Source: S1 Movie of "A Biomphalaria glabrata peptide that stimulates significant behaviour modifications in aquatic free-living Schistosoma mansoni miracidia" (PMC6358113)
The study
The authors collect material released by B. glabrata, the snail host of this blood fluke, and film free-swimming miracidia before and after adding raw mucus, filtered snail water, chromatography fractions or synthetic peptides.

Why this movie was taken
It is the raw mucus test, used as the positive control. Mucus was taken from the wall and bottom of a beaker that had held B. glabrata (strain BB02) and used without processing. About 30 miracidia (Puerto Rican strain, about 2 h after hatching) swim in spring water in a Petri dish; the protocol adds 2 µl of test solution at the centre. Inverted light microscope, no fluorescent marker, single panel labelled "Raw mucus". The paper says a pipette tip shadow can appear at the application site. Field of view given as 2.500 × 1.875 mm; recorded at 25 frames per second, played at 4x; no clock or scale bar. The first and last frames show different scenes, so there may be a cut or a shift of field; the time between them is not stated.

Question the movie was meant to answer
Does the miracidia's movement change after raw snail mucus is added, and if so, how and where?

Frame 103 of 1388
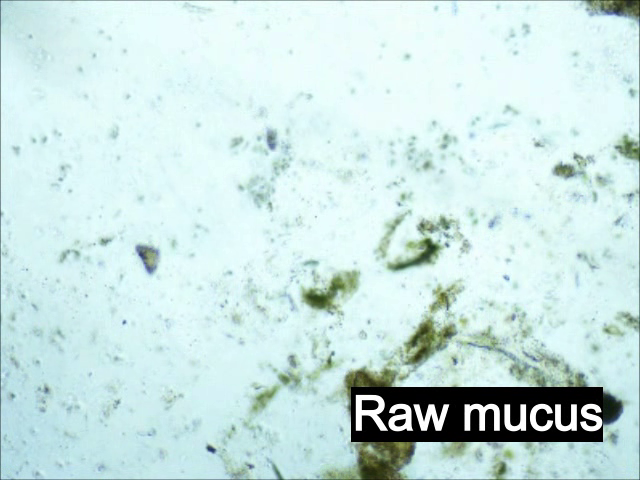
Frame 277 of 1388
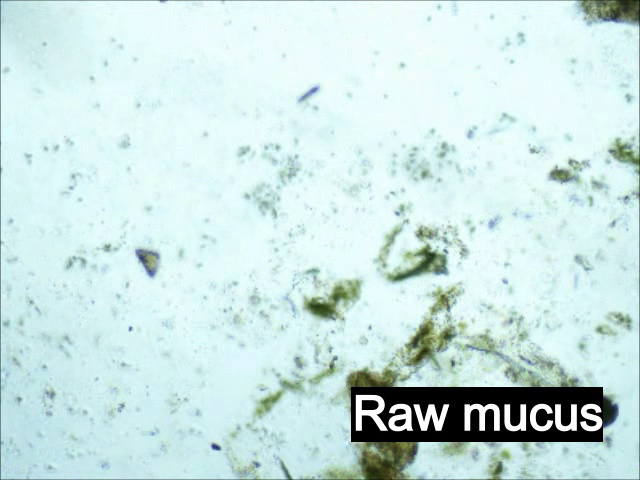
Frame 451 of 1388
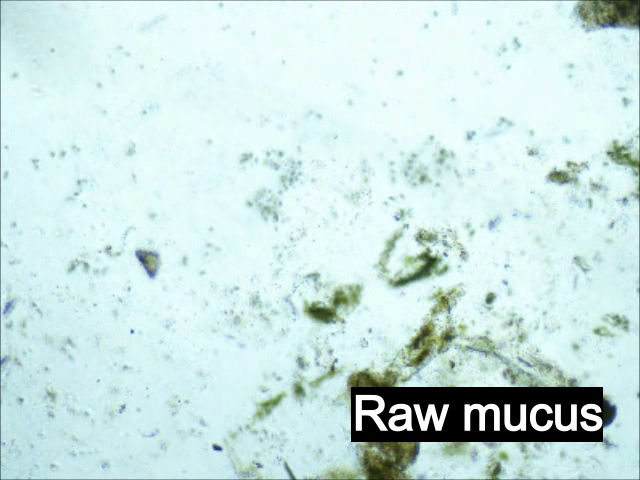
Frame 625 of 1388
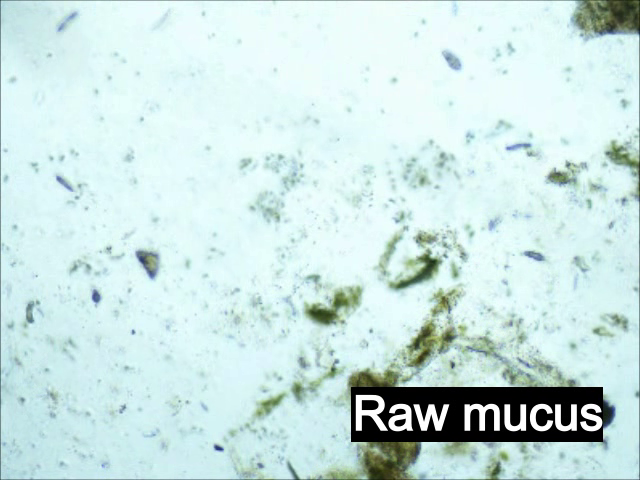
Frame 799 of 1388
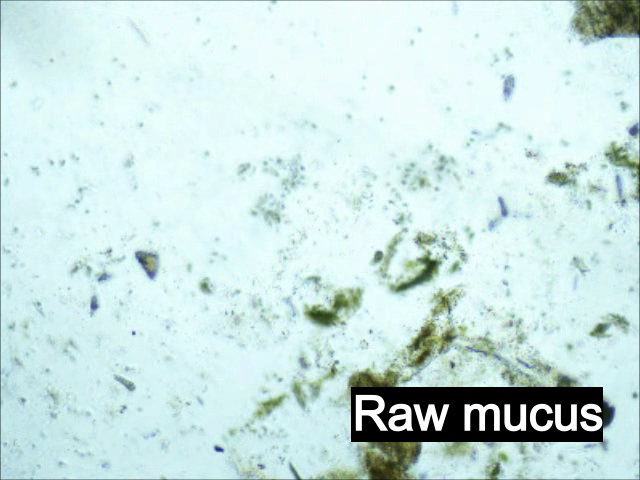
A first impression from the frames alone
Miracidia seem to be recruited in a step: a burst of swimmers, then several settled bodies. Seen: at frame 451 only one clear resident and one or two marginal bodies are present. At frame 476 about five or six larva-like bodies are present together, most of them slender swimmers. Two of these lie side by side, nearly parallel, roughly 0.2 mm apart. By frame 515 about four or five compact or bent bodies have stopped in different parts of the patch, and several are still there at frame 555. My notes described a rise from about four to eight to twelve candidates, which hides this step. Inference: either a cohort met the cue front together, or something outside the larvae (light, vibration, a drifting group of swimmers) brought them in at once. A second burst arrives near frame 1387, and the movie ends before showing whether another settling step follows.

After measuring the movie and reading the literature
Parasite larvae gather singly, not in one burst
Several blood-fluke larvae do swim in and slow down within about ten seconds of each other near snail mucus, but in this one movie their timing is no more clustered than independent visits would give, and the build-up continues gradually afterwards.

Blood-fluke miracidia near raw snail mucus are expected to swim in, turn, slow and stay. The first reader suggested that here they are recruited in a step. First, what could not be tested: settling times were too few for statistics, only every third frame was available, and no replicate mucus movie exists among the files. Everything below is one movie.

The still-frame description is largely right. Frame 451 shows one resident and two bodies cut by the left margin. At 475-478 four swimmers cross, two of them briefly parallel, 0.21 mm apart. At 514 five or six compact or bent larvae lie scattered over the patch. Automatic settled counts go from 2 to 5.

A joint arrival is not supported. Of those five or six, two were followed in as swimmers, one is the old resident, and two or three at the left may be new or may be the earlier margin bodies. Swimmers enter at 454, 463, 466 and 499, from different sides. The settled count then stays mostly at 4-5, reaches 7-8 by 675 and 8-11 after 735, so this is one rise in a continuing build-up.

Timing agrees with independent visits. Swimmers per frame have mean 0.85 and variance 0.84. Eight of 53 visits start in the window; a window at least that full appears in 87% of shuffles. Six artificial extra visits were detected, so the test is not blind. Against this, the burst contains the busiest 64-frame window of the movie, and had the window been chosen beforehand, eight starts against about 3.8 expected would give p near 0.04. The null also comes from the same movie and visits are imperfectly linked.

Outside triggers: brightness shows no step. The scene wobbles by about 0.4 px between kept frames from 445 to 490 while the label stays fixed, the strongest jitter of frames 340-640. Similar wobble recurs through the movie; of eight episodes examined, three had more than one swimmer per frame and four had half or fewer. The overall association is borderline, p about 0.05. Vibration remains a weak lead.

The paper reports localisation in the mucus zone and shows tracks in Fig 2C without a time axis; it plots miracidia per minute for fraction and peptide. Later papers report more entries, longer stays, and gathering through turning at a cue's edge. Three other movies contain jumps in view and cannot test a step.

Conclusion: arrivals and arrests are seen, their timing is compatible with chance, the accumulation is known. That mucus causes the arrest is not tested here.

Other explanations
1. A cohort met a cue front together: about 6%. For: busiest window, several stop within about 40 frames. Against: entry from top-left, top-right and left at 454, 463, 466, 499-508; no excess in the scan. The front is invisible, so no direct test.
2. Outside light: about 2%. Brightness falls smoothly from 233.5 to 233.0 over 430-526, no step.
3. Vibration or flow: about 7%, a lead. The scene, not the fixed label, alternates by 0.3-0.5 px vertically between kept frames from 445 to about 490. Jitter averages 0.394 px there against 0.141 px elsewhere in 340-640 (elsewhere p99 0.364). But 18 segments pass the same threshold, one being the field move. Of 8 examined, swimmers per frame were 1.67 (448-490), 1.46 (202-238), 1.17 (865-880), 0.83 (394-427), 0.50 (253-286), 0.50 (1036-1051), 0.25 (601-622), 0.17 (682-697). Whole-movie rank correlation 0.22-0.27, circular-shift p 0.046-0.053: borderline and post hoc. Camera or aliasing cause not excluded; no vibration log.
4. Bodies already in view or at the margin: explains 1 of the 5-6 settled bodies for certain, perhaps 1-2 more, not the 2 followed in.

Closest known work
Nearest: PMC6358113 (source, opened in passages): same movie, localisation reported, no arrival timing. PMC6744689 (opened in passages): more miracidia enter the field and stay longer within 1 min of susceptible-snail water; pooled counts, no synchrony. PMC9589101 (opened in passages): naive SCW raises tracks/min by 154% and duration of presence by 104%; no test of clustered arrival. PMC12236672 (opened in passages): accumulation at the edge of a snail-cue gradient by increased turning on leaving it. PMC7369018 (not opened, abstract only): bird schistosome chemotactic swimming. Left as new: only the negative timing result in one movie, which is minor.

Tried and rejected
Dark-body detection against a long background failed because drifting debris dominates, as did long-window tracking. A border-entry tracker found only 2 of the visible entries in 451-515, so its p values were discarded although they favoured my reading. Kept: size-filtered counts checked by eye at 475 and 550, fast-swimmer counts, visit shuffling. The view jumps at 1174-1177, so later counts are not comparable. The late burst is real, about 3 swimmers at 1381 and 4 at 1387, but has no follow-up and was not in the statistics.

